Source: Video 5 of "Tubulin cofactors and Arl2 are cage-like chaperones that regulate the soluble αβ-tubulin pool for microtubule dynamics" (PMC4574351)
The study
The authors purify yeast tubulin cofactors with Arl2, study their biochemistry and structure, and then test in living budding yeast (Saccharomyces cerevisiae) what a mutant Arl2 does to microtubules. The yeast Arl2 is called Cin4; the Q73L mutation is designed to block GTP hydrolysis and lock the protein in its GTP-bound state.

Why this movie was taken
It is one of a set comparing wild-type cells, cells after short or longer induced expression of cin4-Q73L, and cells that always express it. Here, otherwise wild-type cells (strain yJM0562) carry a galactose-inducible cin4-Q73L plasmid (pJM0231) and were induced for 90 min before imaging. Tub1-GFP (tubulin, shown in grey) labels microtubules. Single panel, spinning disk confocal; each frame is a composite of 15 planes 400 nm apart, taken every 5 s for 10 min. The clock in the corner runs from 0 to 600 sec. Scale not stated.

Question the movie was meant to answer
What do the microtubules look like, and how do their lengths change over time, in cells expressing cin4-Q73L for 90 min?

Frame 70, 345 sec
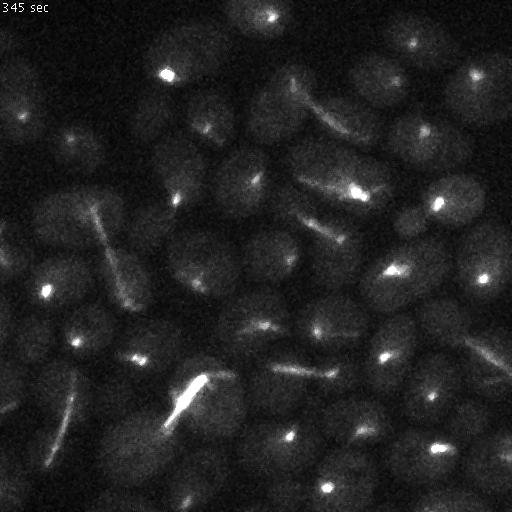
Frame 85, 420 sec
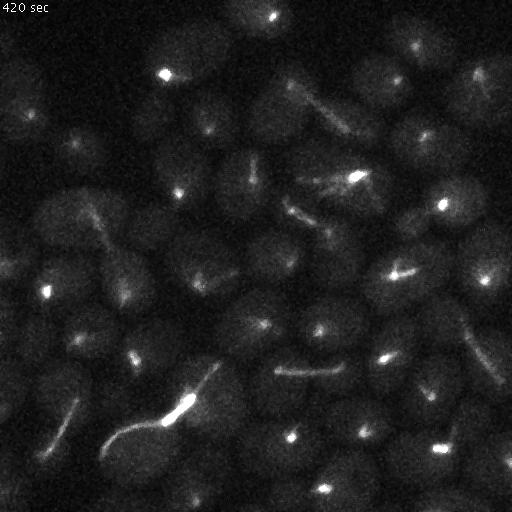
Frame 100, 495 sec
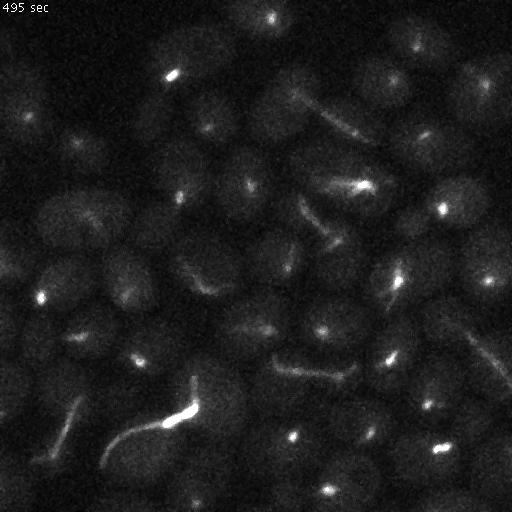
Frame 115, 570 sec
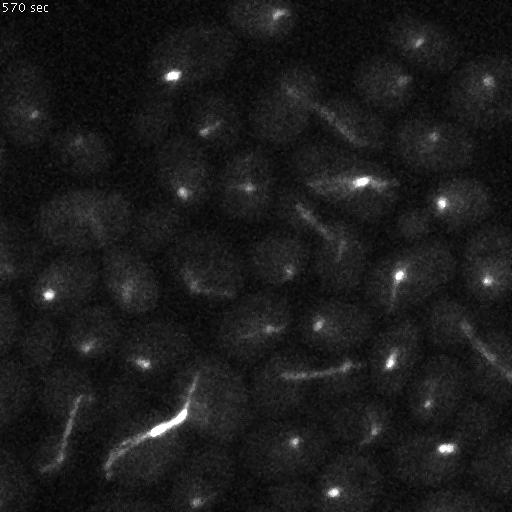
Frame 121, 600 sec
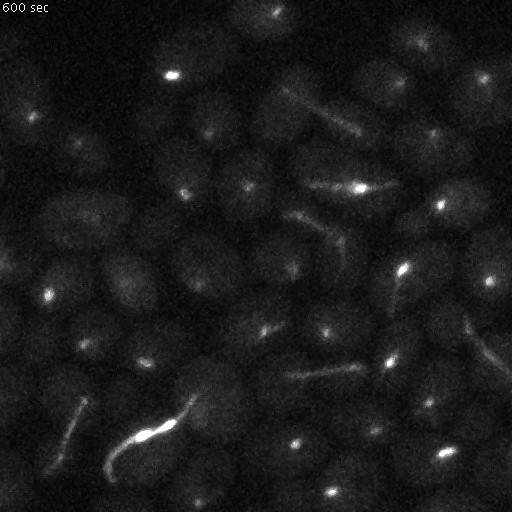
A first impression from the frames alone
After spindle disassembly, Tub1-GFP stays as a diffuse cloud and neither daughter visibly rebuilds an aster. Frames: as the spindle loses continuity (frames 83–90), the lower cell's pole region becomes a broad soft glow instead of a sharp focus. A hazy interior, brighter than many neighbours, remains at frame 121. The upper cell keeps only a faint smear. No clear astral arm appears in either cell for over two minutes, although the spindle's tubulin should have been released. Knowledge: yeast pole bodies normally carry cytoplasmic microtubules around mitotic exit and G1. Inference: released dimers may linger in the nucleus, or may not be readily reused while Cin4-Q73L is present; a cofactor-cycle defect could show up first at this step. Bleaching and defocus are the main alternatives.

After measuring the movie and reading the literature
Tubulin haze predates the spindle's breakdown
In the one yeast pair seen finishing division, the tubulin haze was already present while the spindle was intact, and the one normal pair in the control movie also shows few or no long bright microtubules afterwards, so this movie gives no evidence of a mutant defect.

What the movie cannot test comes first. It contains one completed spindle breakdown, two daughters, with no nuclear or pole marker and no separate z-planes. The cause of any missing aster and the location of the haze are therefore untested.

When a yeast spindle comes apart, its tubulin should return to the soluble pool while the poles keep cytoplasmic microtubules. The first reader saw, with GTP-locked Cin4, a haze that outlived the spindle and no new aster, and suspected blocked tubulin reuse. The spindle does break at about 415-435 s, leaving a focus in haze below and a faint smear above.

The haze is not a product of the break. Against 34 other cells in the same frames, the lower cell was at the 97th percentile before and after. Measured only far from bright polymer, its ratio to those cells goes from 1.50 just before to 1.32, 1.35 and 1.26; the upper stays near 1.15. Neither of two daughters, nor any of five in other movies, steps up. One result runs the other way: the lower cell's ratio climbs in the minutes before the break, which may be slow release or spindle blur. The halo around each pole is within the other cells' range. The lower focus persists; the upper one fades.

The missing aster holds for long, bright arms only. The lower cell has none of 20 px or more after 60 s; the upper shows a short line in 42% of frames at 60-120 s. Implanted arms are found in 87% of lower-cell frames at 30 grey but 26% at 20, and the field has bleached from 78 to 28 grey. In the same windows 16-19 of 34 other cells are armless too.

The wild-type control is one pair. Its mother first shows a clear two-sided line (67% of frames at 10-60 s), more than the induced cells do, then has no such arm in most later frames to 460 s, where implants at 30 grey are found in 86-100%. Its bud and two of three Video 7 daughters look armless as well, but at 60-172 s the test is too insensitive there to count.

The source paper (Figs 8 and 9, Table 6) reports fewer astral microtubules per cell and proposes a soluble-tubulin defect, but measured dynamics in preanaphase cells only. A modest regrowth delay is not excluded. I judge ordinary mitotic exit, in a hazy cell late in a bleached movie, about 75% likely.

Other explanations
1. Cin4-Q73L blocks or delays tubulin reuse after breakdown: about 7%. For: the paper's population result of fewer arms per cell; V5 poles dimmer than the wild-type mother; slow rise of the lower-cell haze before breakdown. Against: no rise at breakdown, wild-type pair similar later, 16-19 of 34 other V5 cells armless too. Test needed: synchronised, unbleached divisions with pole marker; cannot be run here.
2. Bleaching below detection as the sufficient cause of 'no aster': about 20% alone, and a likely contributor. Implants at 10-20 grey are found in only 4-26% of lower-cell frames.
3. Local defocus of this pair: about 15% as main contributor. The spindle already looks broad and soft from about frame 80; field-wide sharpness does not drop, which does not test this cell.
4. A special retained nuclear pool: about 5%. Halo/far ratio is ordinary; no nuclear marker.
Rivals 2 and 3 overlap with the best explanation.

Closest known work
Nearest opened: PMC4574351 (source): same strain and movie set, general loss of astral microtubules and soluble-pool idea; no late-mitotic cells. PMC4957831 (opened, passages): GFP-Tub1 timing of spindle disassembly against septum and ring events; same stage, no haze or aster regrowth in the passages read. PMC9672857 (opened, passages): delayed spindle disassembly and G1 entry in spc110 mutants. PMC2958848 (opened, passages): tubulin mutation changes cytoplasmic microtubules, preanaphase. PMC12881605 (opened, passages): cofactor cryo-EM, recycling model. PMC2983061 (spindle disassembly) could not be opened. Left as new: nothing established.

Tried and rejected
Step rise of haze at breakdown: none, with two diffuse measures. Abnormal halo: within range. My earlier claim that all wild-type and Video 7 daughters lack arms was narrowed: implants at 30 grey, 60-172 s, are found in 86% of frames in the V4 mother and 71% in V7 Lm, but only 14% in the V4 bud, 21% in V7 Rm and 0% in V7 Rb. Right-edge cell of Video 5: cut off, no breakdown seen. Bottom-left pair of Video 7: viewed, not measured. Mass balance from early frames: saturated (6812 pixels at frame 1).

